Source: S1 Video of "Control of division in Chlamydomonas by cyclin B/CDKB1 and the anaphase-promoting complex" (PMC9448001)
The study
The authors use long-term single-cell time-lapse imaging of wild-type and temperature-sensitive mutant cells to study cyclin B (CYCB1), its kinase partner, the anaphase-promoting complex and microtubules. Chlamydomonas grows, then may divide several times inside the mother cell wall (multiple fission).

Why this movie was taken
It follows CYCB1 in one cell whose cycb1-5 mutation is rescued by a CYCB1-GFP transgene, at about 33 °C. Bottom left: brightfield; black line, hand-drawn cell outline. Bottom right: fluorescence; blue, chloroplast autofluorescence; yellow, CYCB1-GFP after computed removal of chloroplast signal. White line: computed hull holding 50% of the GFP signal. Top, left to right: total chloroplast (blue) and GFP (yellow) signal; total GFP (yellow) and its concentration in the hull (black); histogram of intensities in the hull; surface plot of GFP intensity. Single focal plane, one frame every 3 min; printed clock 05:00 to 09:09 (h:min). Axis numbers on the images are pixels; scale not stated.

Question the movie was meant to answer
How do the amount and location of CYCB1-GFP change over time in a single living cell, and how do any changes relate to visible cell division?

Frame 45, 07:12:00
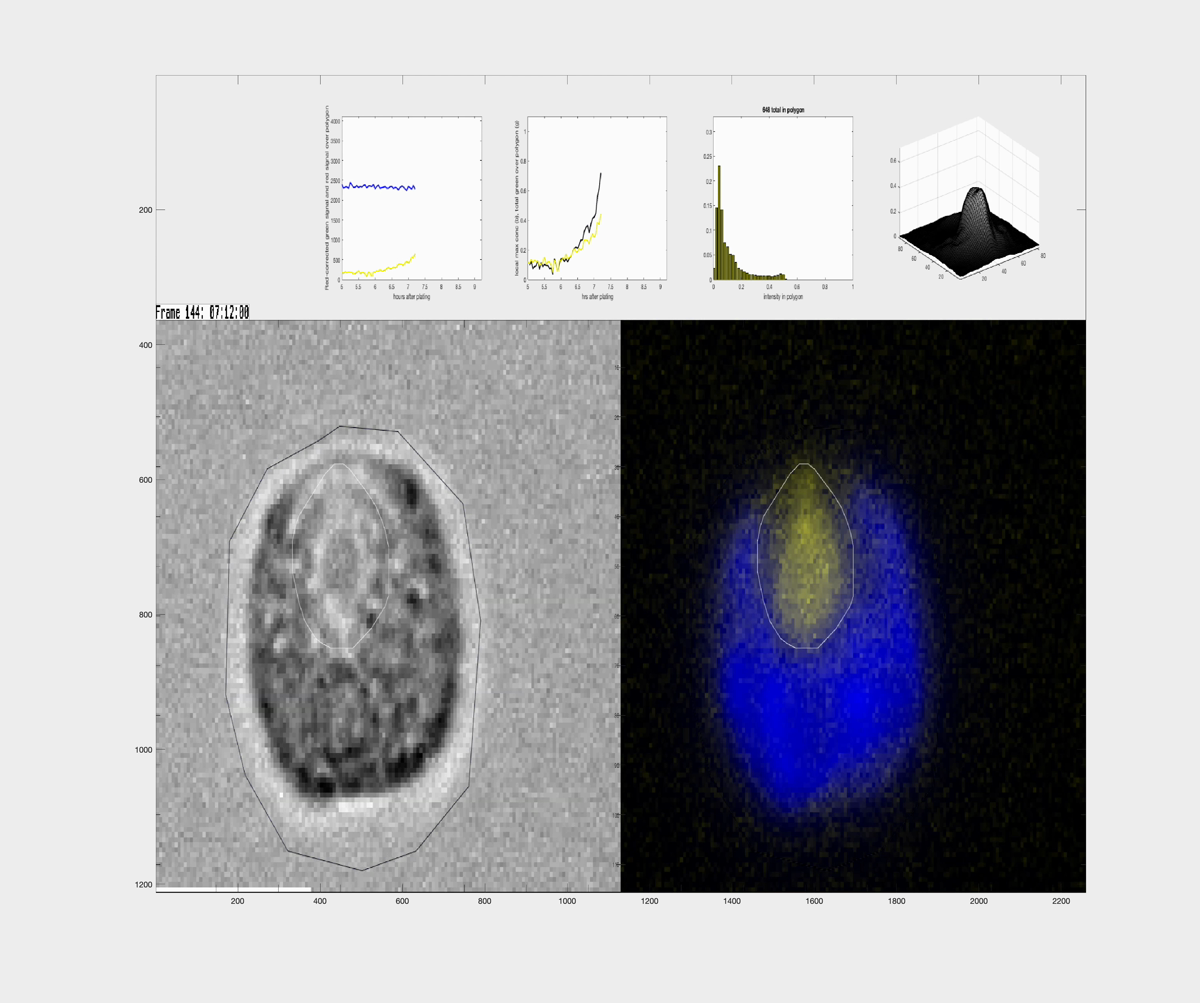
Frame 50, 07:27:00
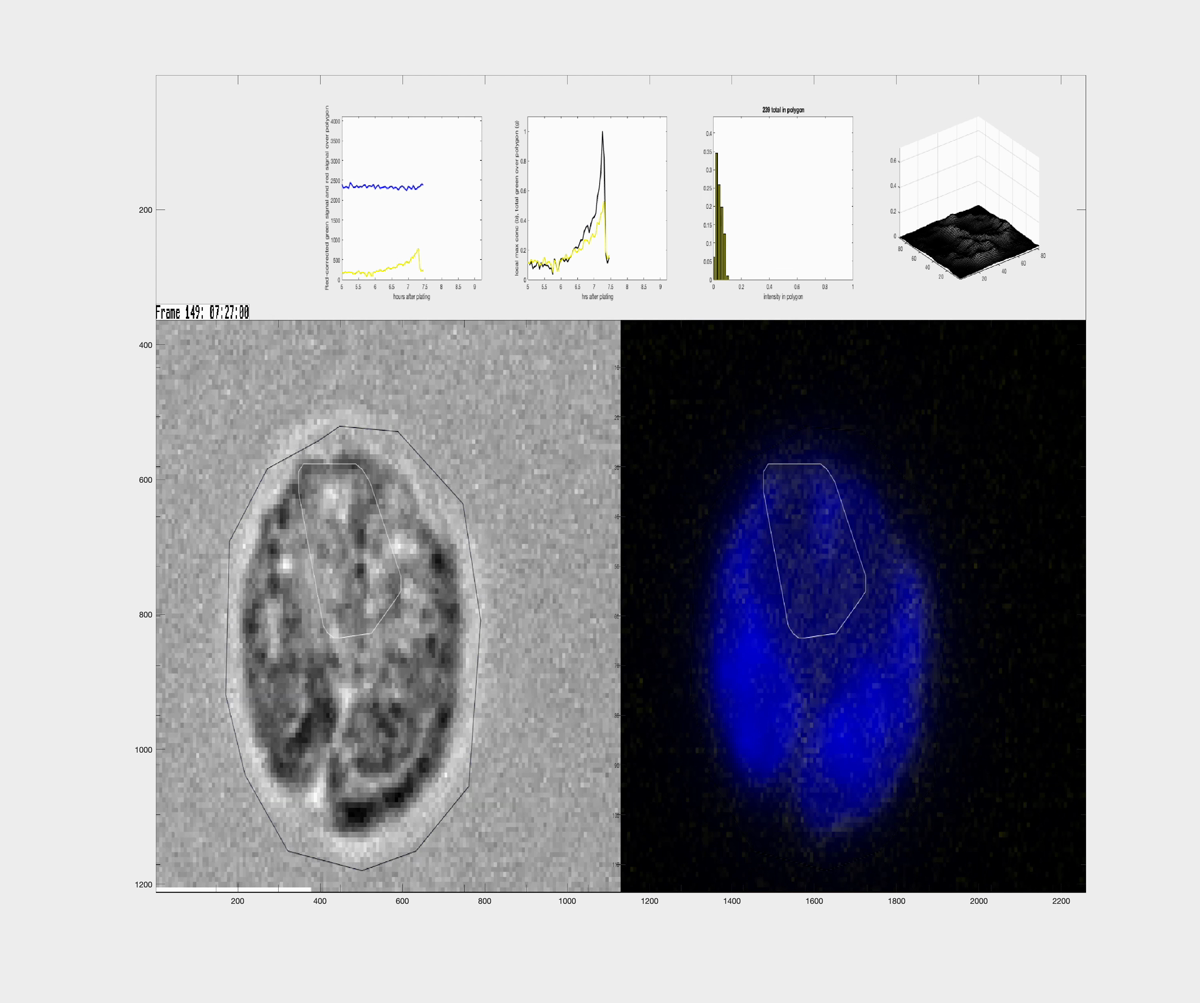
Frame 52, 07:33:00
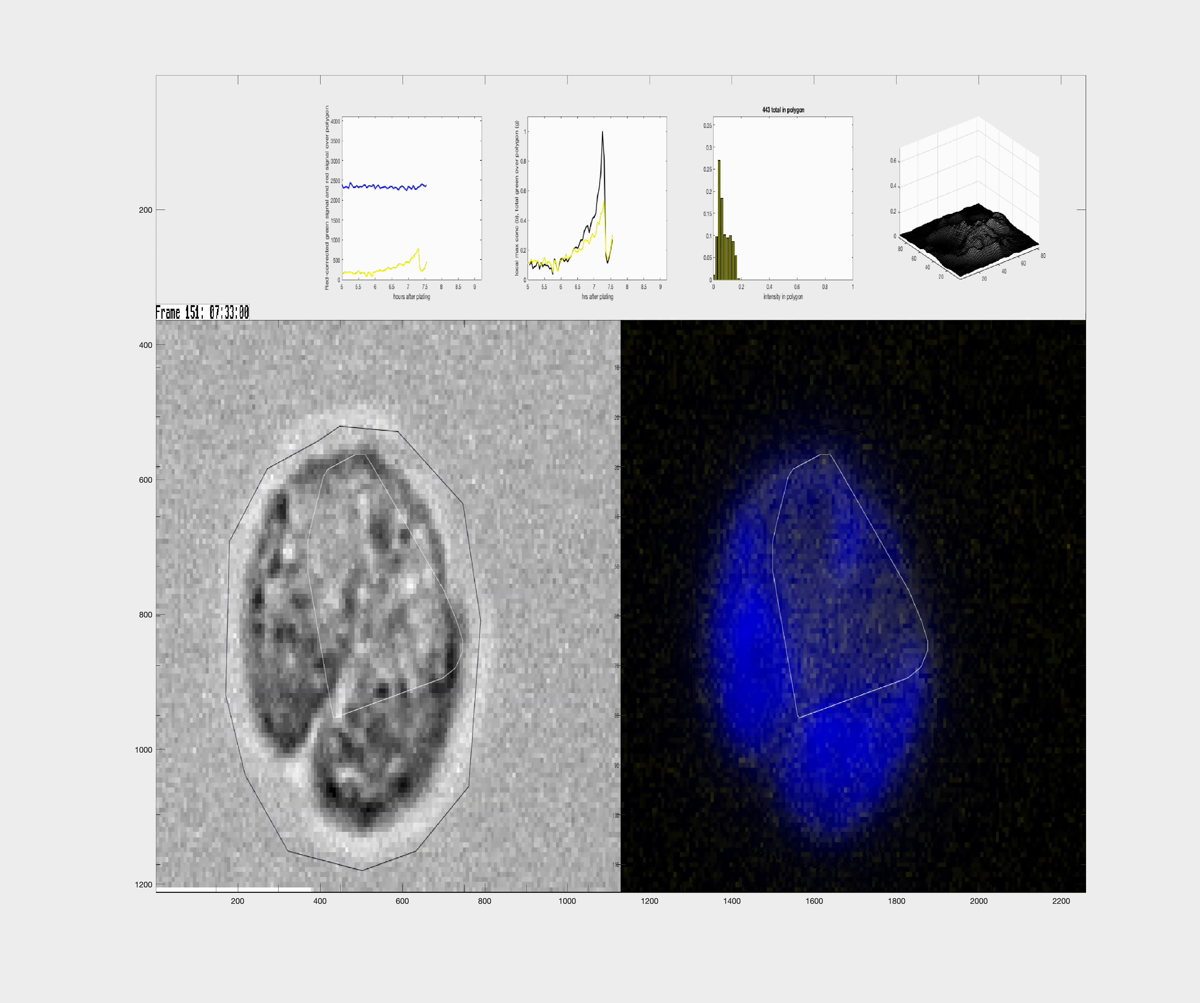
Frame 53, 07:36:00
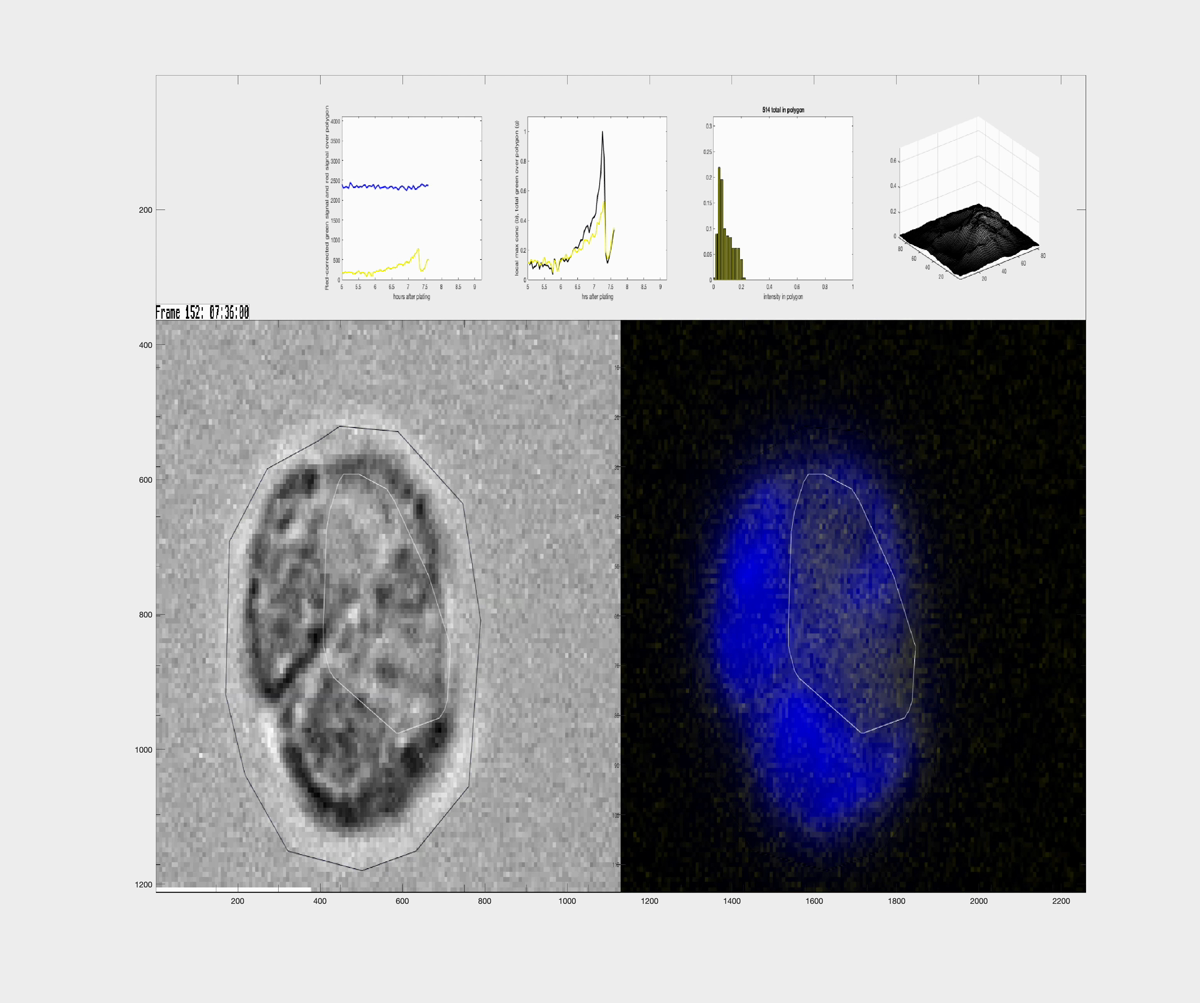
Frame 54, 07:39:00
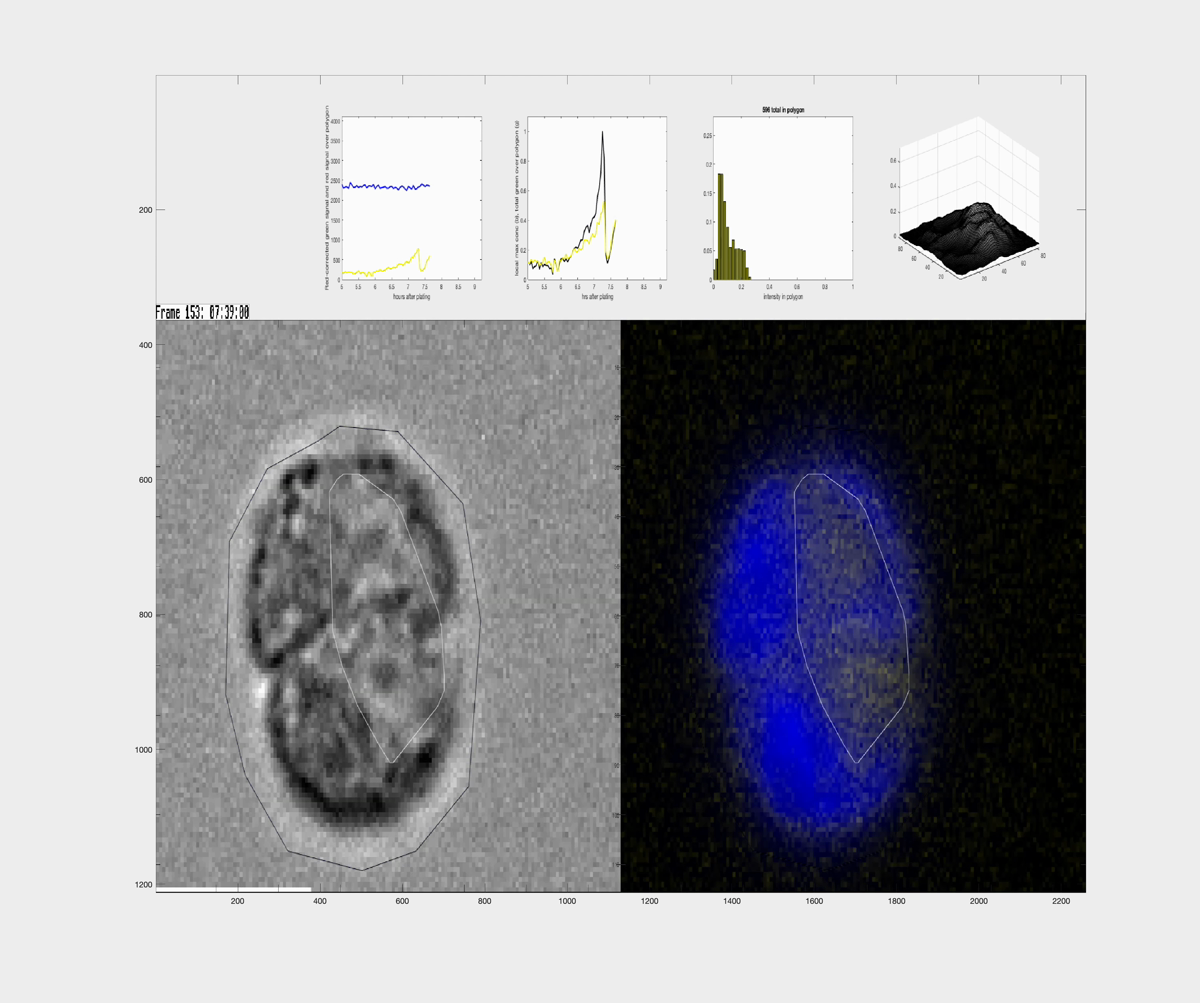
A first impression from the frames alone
CYCB1 available per dividing cell falls from round to round, yet every round ends in cleavage. Seen: total CYCB1-GFP peaks are similar in rounds one and two and about 1.5-fold higher in round three, but they are shared among one, two and four cells. The single first pool is also much steeper in the surface plot than any later pool. Each peak is followed by furrows. Established: nuclei shrink with their cells during multiple fission. Inference: the mitotic threshold may scale with cell or nuclear volume, or DNA content, or round one may overshoot a fixed threshold. A single focal plane, and a hull that spans several cells, could exaggerate the fall.

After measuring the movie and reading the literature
Daughters divide with less cyclin B than mothers
In three of three recorded algal cells that divided three times in a row, the average daughter cell held well under half as much of the mitosis protein cyclin B before the second and third divisions as the mother held before the first, yet the divisions went ahead.

A Chlamydomonas mother cell cuts itself into eight in three quick rounds, making cyclin B (CYCB1) before each and destroying it after. The first reader asked whether each dividing cell has less CYCB1 as rounds go by, and whether the threshold for mitosis scales.

Two tests of the second part cannot be run: nuclear volume has no marker here, and the level needed to enter mitosis needs titration. A third, whether the CYCB1 pools shrink, came out mostly against the simple idea.

The count behind the first part holds. Group totals peak at about 777, 704 and 1142 when one, two and four cells are about to cleave. My own pixel sums agree (r = 0.95) and nothing saturates. With baseline removed the mean share is 1, 0.37, 0.36: one drop, then level. Two traces in the paper's figures, read by eye, give 1, 0.34, 0.25 and 1, 0.41, 0.26. So later shares are below the first in 3 of 3, and fall clearly again in 2 of 3. New furrows follow every drop in the movie. Equal amounts per nucleus would need totals of 1, 2, 4; the mean is 1, 0.76, 1.16. Lost focus alone is unlikely to hide that much in a widefield microscope. The z-projected S9 Video offers one weak cell of eight tried.

Why the share falls is open. Published work says nuclear volume halves each division while the total stays fixed (PMC4841777). A similar group total would then mean a similar concentration, and I favour this at about 45%. But when I shrank the first pool by computer and placed copies at the later positions, the fit found areas of 914 and 1281 for rounds three and two; real pools measured 2011 or 1273, and 1588, and were dimmer than the copies. Out-of-focus blur could widen and dim them, as could a true fall in concentration. An overshoot in round one also remains possible. DNA content is excluded, since each nucleus brings the same genome to mitosis every time.

The paper plots these curves (Fig 2B, S2 Fig) but, in the text I read, never counts per cell. The nearest known case is CDKG1, whose amount per nucleus falls each round; unlike CYCB1 it is not remade. What is left as new is small: a remade cyclin also ends up lower per cell, in three traces, and division proceeds.

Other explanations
1. Focus. For brightness and pool width: about 60% that it contributes importantly, since real pools are wider and dimmer than a sharp shrunken pool and the plane is single. For the fall in total per cell: about 20% as main cause. Lamp-lit widefield imaging largely keeps defocused light in the total (established optics), and equal amounts per nucleus would need totals of 1/2/4, against a mean of 1/0.76/1.16. Losses outside the hand-drawn outline and in chloroplast subtraction are not excluded.
2. Dimmer nuclei of unchanged size, that is a real fall in concentration: about 20%. For: pool areas at frame 72 match this control. Against: published halving of nuclear volume; frame 71 pools are smaller.
3. Round 1 overshoots a fixed amount threshold: about 15%. For: longer accumulation, and equal per-cell peaks in rounds 2 and 3 here. Against: a further fall in round 3 in 2 of 3 traces (0.34 to 0.25, 0.41 to 0.26). Not testable without titration.
These overlap and need not sum to one.
4. DNA content: under 3%. Each round is a complete replication and division, so DNA per nucleus at mitosis is the same each time (established).
5. Asynchrony with 3 min sampling: minor; the paper calls degradation sharply synchronous.
6. Bleaching: unlikely, as the protein is remade each round and round 3 total rises.

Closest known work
Nearest: PMC4841777 (opened, passages). Chlamydomonas CDKG1 amount per nucleus falls each round; CDKG1 to DNA ratio drops more than two-fold per division; nuclear volume halves, total nuclear volume fixed. Same: a nuclear cell cycle regulator shared out across multiple fission. Different: CDKG1 is made once and not replaced, CYCB1 is destroyed and remade each round. Left as new: only that a remade cyclin also ends up lower per cell at each later mitosis.
PMC9448001 (source, opened): same curves; per-cell fall not stated in what I read.
PMC6488275 (opened, passages): fission yeast cyclin B concentration rises with cell size; no serial reductive divisions.
PMC10977881 (not opened; abstract opening only): size control by a cytosolic RNA-binding protein in Chlamydomonas.
Six searches showed no paper measuring cyclin B per nucleus through multiple fission; they cover openly licensed titles and abstracts only.

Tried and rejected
Against the reading: (1) pools do not shrink as expected; half-maximum areas in a check already showed this and my first draft left them out; a check repeats it with controls. (2) Fit integrals give group totals of 1946 (frame 46), 1660 (57), 2775 (71), 4222 (72), so per cell 1/0.43/0.36-0.54. The control fits overstate four-pool sums by about 36-50% (2645 recovered against 1946 put in; 4665 against 3114), so these sums are not used for the ratio. (3) Round 2 totals low in 3 of 3, round 3 high here, so the group total is not constant. (4) No further per-cell fall from round 2 to 3 in this movie.
S9 Video, 15-slice projections, 8 windows: only A gave a clean two-pool second round (108 to 54 raw; 84 to 49 scaled to background). F (87 to 33) is near noise; C's second peak is a neighbour; I showed a first division only; B, D, E and H gave no clean second peak. Flicker, a first peak cut by the movie start, and viability loss under this imaging make it weak. 
S2 Video: no division. First reader's DNA-content idea rejected. The neighbour at frame 71 does not explain round 3, since the total already passed round 1 by frames 68-70.
Withdrawn from the first draft: that most of the flattening is what geometry predicts.

